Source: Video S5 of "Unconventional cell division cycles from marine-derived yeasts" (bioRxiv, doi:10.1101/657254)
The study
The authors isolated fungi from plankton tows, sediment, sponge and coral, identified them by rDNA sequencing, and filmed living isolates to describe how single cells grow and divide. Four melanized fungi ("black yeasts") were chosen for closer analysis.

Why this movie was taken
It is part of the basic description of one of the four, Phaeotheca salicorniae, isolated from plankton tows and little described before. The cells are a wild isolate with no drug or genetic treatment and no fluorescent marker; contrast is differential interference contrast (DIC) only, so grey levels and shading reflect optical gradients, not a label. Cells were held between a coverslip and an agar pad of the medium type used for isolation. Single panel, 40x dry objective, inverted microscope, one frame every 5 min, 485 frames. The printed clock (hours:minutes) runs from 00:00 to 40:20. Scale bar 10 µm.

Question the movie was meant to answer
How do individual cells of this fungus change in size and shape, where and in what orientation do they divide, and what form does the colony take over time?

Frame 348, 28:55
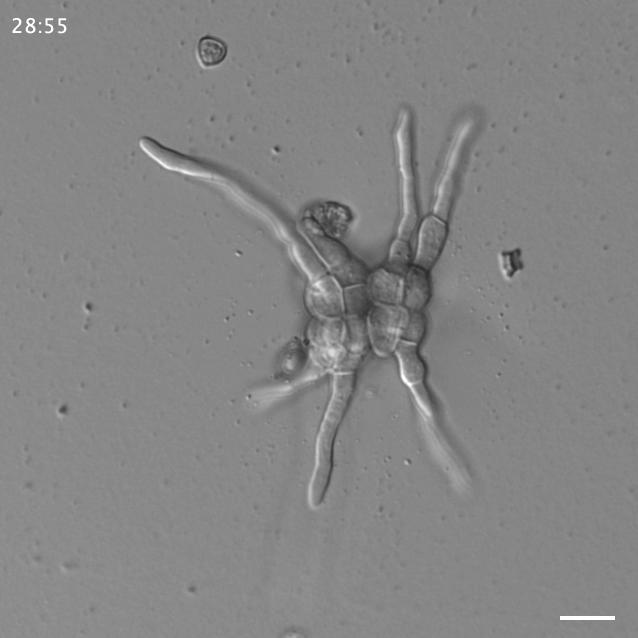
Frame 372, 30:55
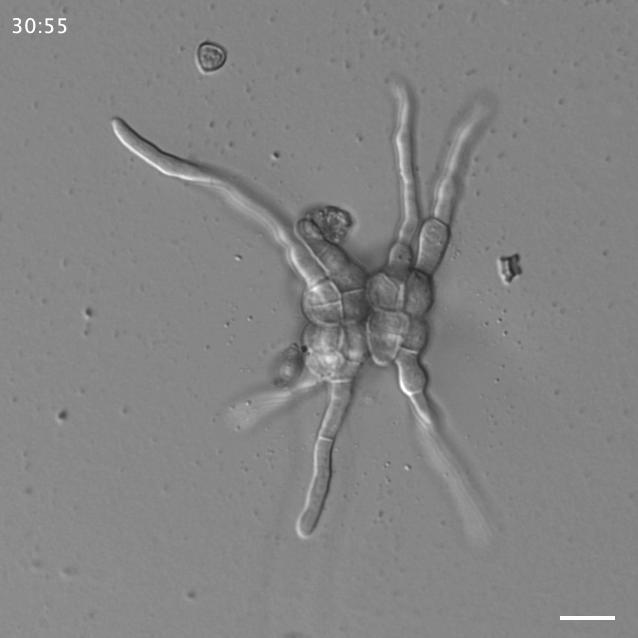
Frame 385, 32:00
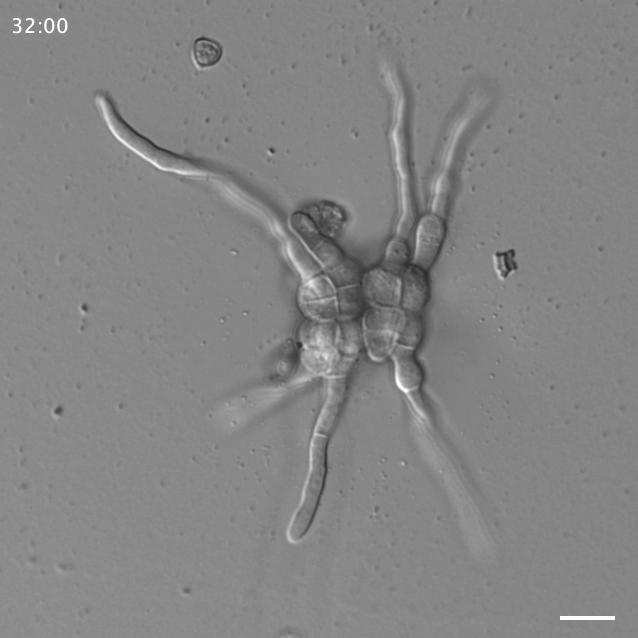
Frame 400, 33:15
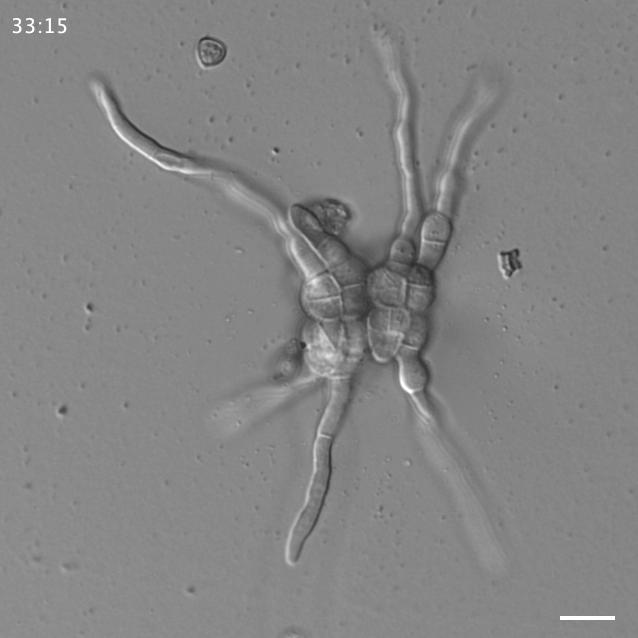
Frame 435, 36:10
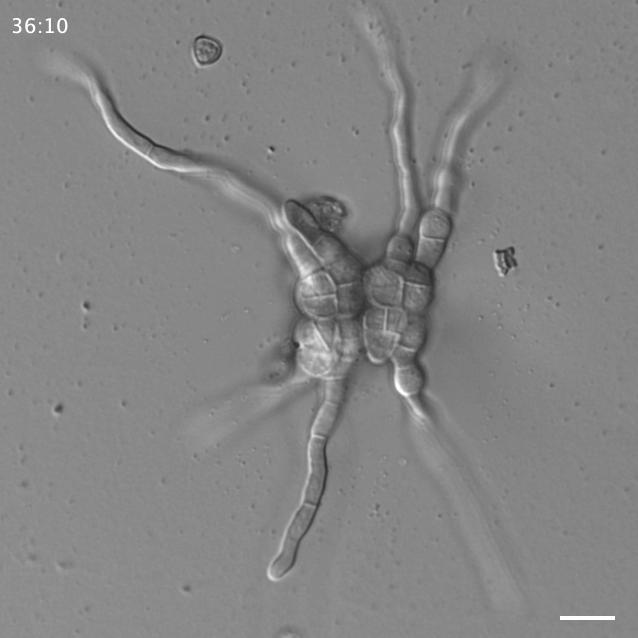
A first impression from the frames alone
Hyphal bases round up and divide like packet cells, including along the filament axis. Seen: tube laid down by tip growth later bulges into barrel-shaped or near-spherical segments, while tube farther out stays narrower. These segments then gain walls: first finger base about 32:35, lower right near 33:45, and a wall roughly along the axis of the rounded lower right segment by about 39:20. Known: septa in typical hyphae are transverse, and older hyphal wall usually stiffens. Inference: growth mode seems reversible within one tube, from isotropic to polarized and back. Wall that yields sideways may let the division plane turn. The segments could be early meristematic or endoconidial mother cells, which relatives are known to form, but no release is seen.

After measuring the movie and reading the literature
Fungal filament segments swell back into dividing packets
After a thin fungal filament is walled off into segments, its oldest segments swell sideways and divide again, in one of three cases with a wall along the filament; the source paper already describes and plots this behaviour.

What cannot be settled comes first. Without a wall stain or through-focus images the one axial line in this movie cannot be proved a complete septum, and the reader's suggested mechanism, that a wider segment lets the division plane turn, came out against when tested.

The observation itself holds. In the lower right filament a tube made by tip growth is walled off by a distal septum by frame 300. Its width is flat at 3.5 µm over frames 255-300, then climbs to 5.25 µm by frame 485. The first finger base also widens, and the inner filament base rounds by eye: 3 of 3 named bases, in one colony. Swelling starts near frame 320 and follows septation. It is not confined to bases, since the distal rows of a later filament widen too.

Five new walls appear in these bases. Four are transverse or tilted-transverse; one of five is axial. The axial line is absent to 456-458, visible by 460-462, and fixed to the end, an hour earlier than reported.

When that wall formed the segment was about 26 px long and 28.5 px wide. The proximal half of the first finger, about 24 by 27 px, built a tilted-transverse wall instead. So neither width nor shape alone explains the plane, though this is one pair read by eye.

The behaviour repeats in Video S6, the only other movie of this species. All four filaments in its insets swell and gain walls. One bulbous compartment is cut transversely by frame 95 and one half lengthwise by frame 155-160; at least two oblique walls are visible, while many disc-like cells keep dividing transversely. Sampled frames of two other species show no such tubes and do not test it.

The source paper reports this directly: hyphal cells near the colony septate, swell and make spherical cells that can form multiple orthogonal septa within the hypha, read as a return to yeast-like growth or possibly spore formation. Figure 6C draws it and 6F plots the widening; Figure 2D sketches subdivided hyphal bases. The S6 legend says "reverting back to yeast cells". Similar hypha-to-muriform conversion is known in Fonsecaea pedrosoi (PMC7410477), and meristematic growth defines a group of black fungi (PMC8856086).

Seen: widening, new walls, one axial line. Untested: wall mechanics, nuclear division, spore fate, what sets the plane. The finding is real for these filaments, ordinary for the fungus, and already in the source paper.

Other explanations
1. Axial line is a fold, an overlapping cell or a tilted septum: about 12-15%. For: single DIC plane, a tilted wall does form in the first finger, n=1 in S5. Against: sharp onset, fixed position, spans two existing walls, clean T-shaped case in S6.
2. Segments wide from the start: under 3%. Width was flat at frames 255-300 and then rose.
3. Focus drift fakes the widening: about 3%. For: other parts of the field defocus. Against: sharp edges in the segment, progressive rise.
4. Spore (endoconidium or arthrospore) formation rather than vegetative reversion: about 30%, overlapping with the main explanation and raised by the authors. S5 shows no release (0 of 3 bases); S6 shows round cells emerging at the colony edge.
5. Passive swelling of ageing compartments: about 5%. Against: new walls are built in all 3 bases.

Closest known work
Nearest, opened: source preprint 10.1101/657254, same species, same movies, same claim. Left as new: only the single-segment timing, and the remark that two segments of like shape divided in different planes. The published version PMC7076734 was tried but is not in the open collection.
PMC7410477 (passages opened): Fonsecaea pedrosoi hyphae swell, gain cross-septa and become muriform cells with transverse and longitudinal walls. Same conversion; differs in fungus, host tissue and weeks-long time scale.
PMC8856086 (passages opened): review defining meristematic growth as isodiametric enlargement and division, and noting shifts between thin hyphae and meristematic or yeast-like growth; no live tracking.
PMC10190654 (opened) and PMC13064199 (passages opened): genome notes on marine Dothideomycetes citing division-mode plasticity; no segment rounding in what was read.

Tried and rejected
A shape rule (wall turns once the segment is no longer longer than wide) was tested on the S5 bases and failed on the first finger's second wall. Debris-template registration scores fall away from frame 400 (0.26-1.0), so landmarks were checked by eye on gridded crops. Distal tube width was dropped as a control because it defocuses; the lower middle filament is only a partial control because its distal rows widen. Literature searches found no other live study of this species. S6 walls were not counted exhaustively.

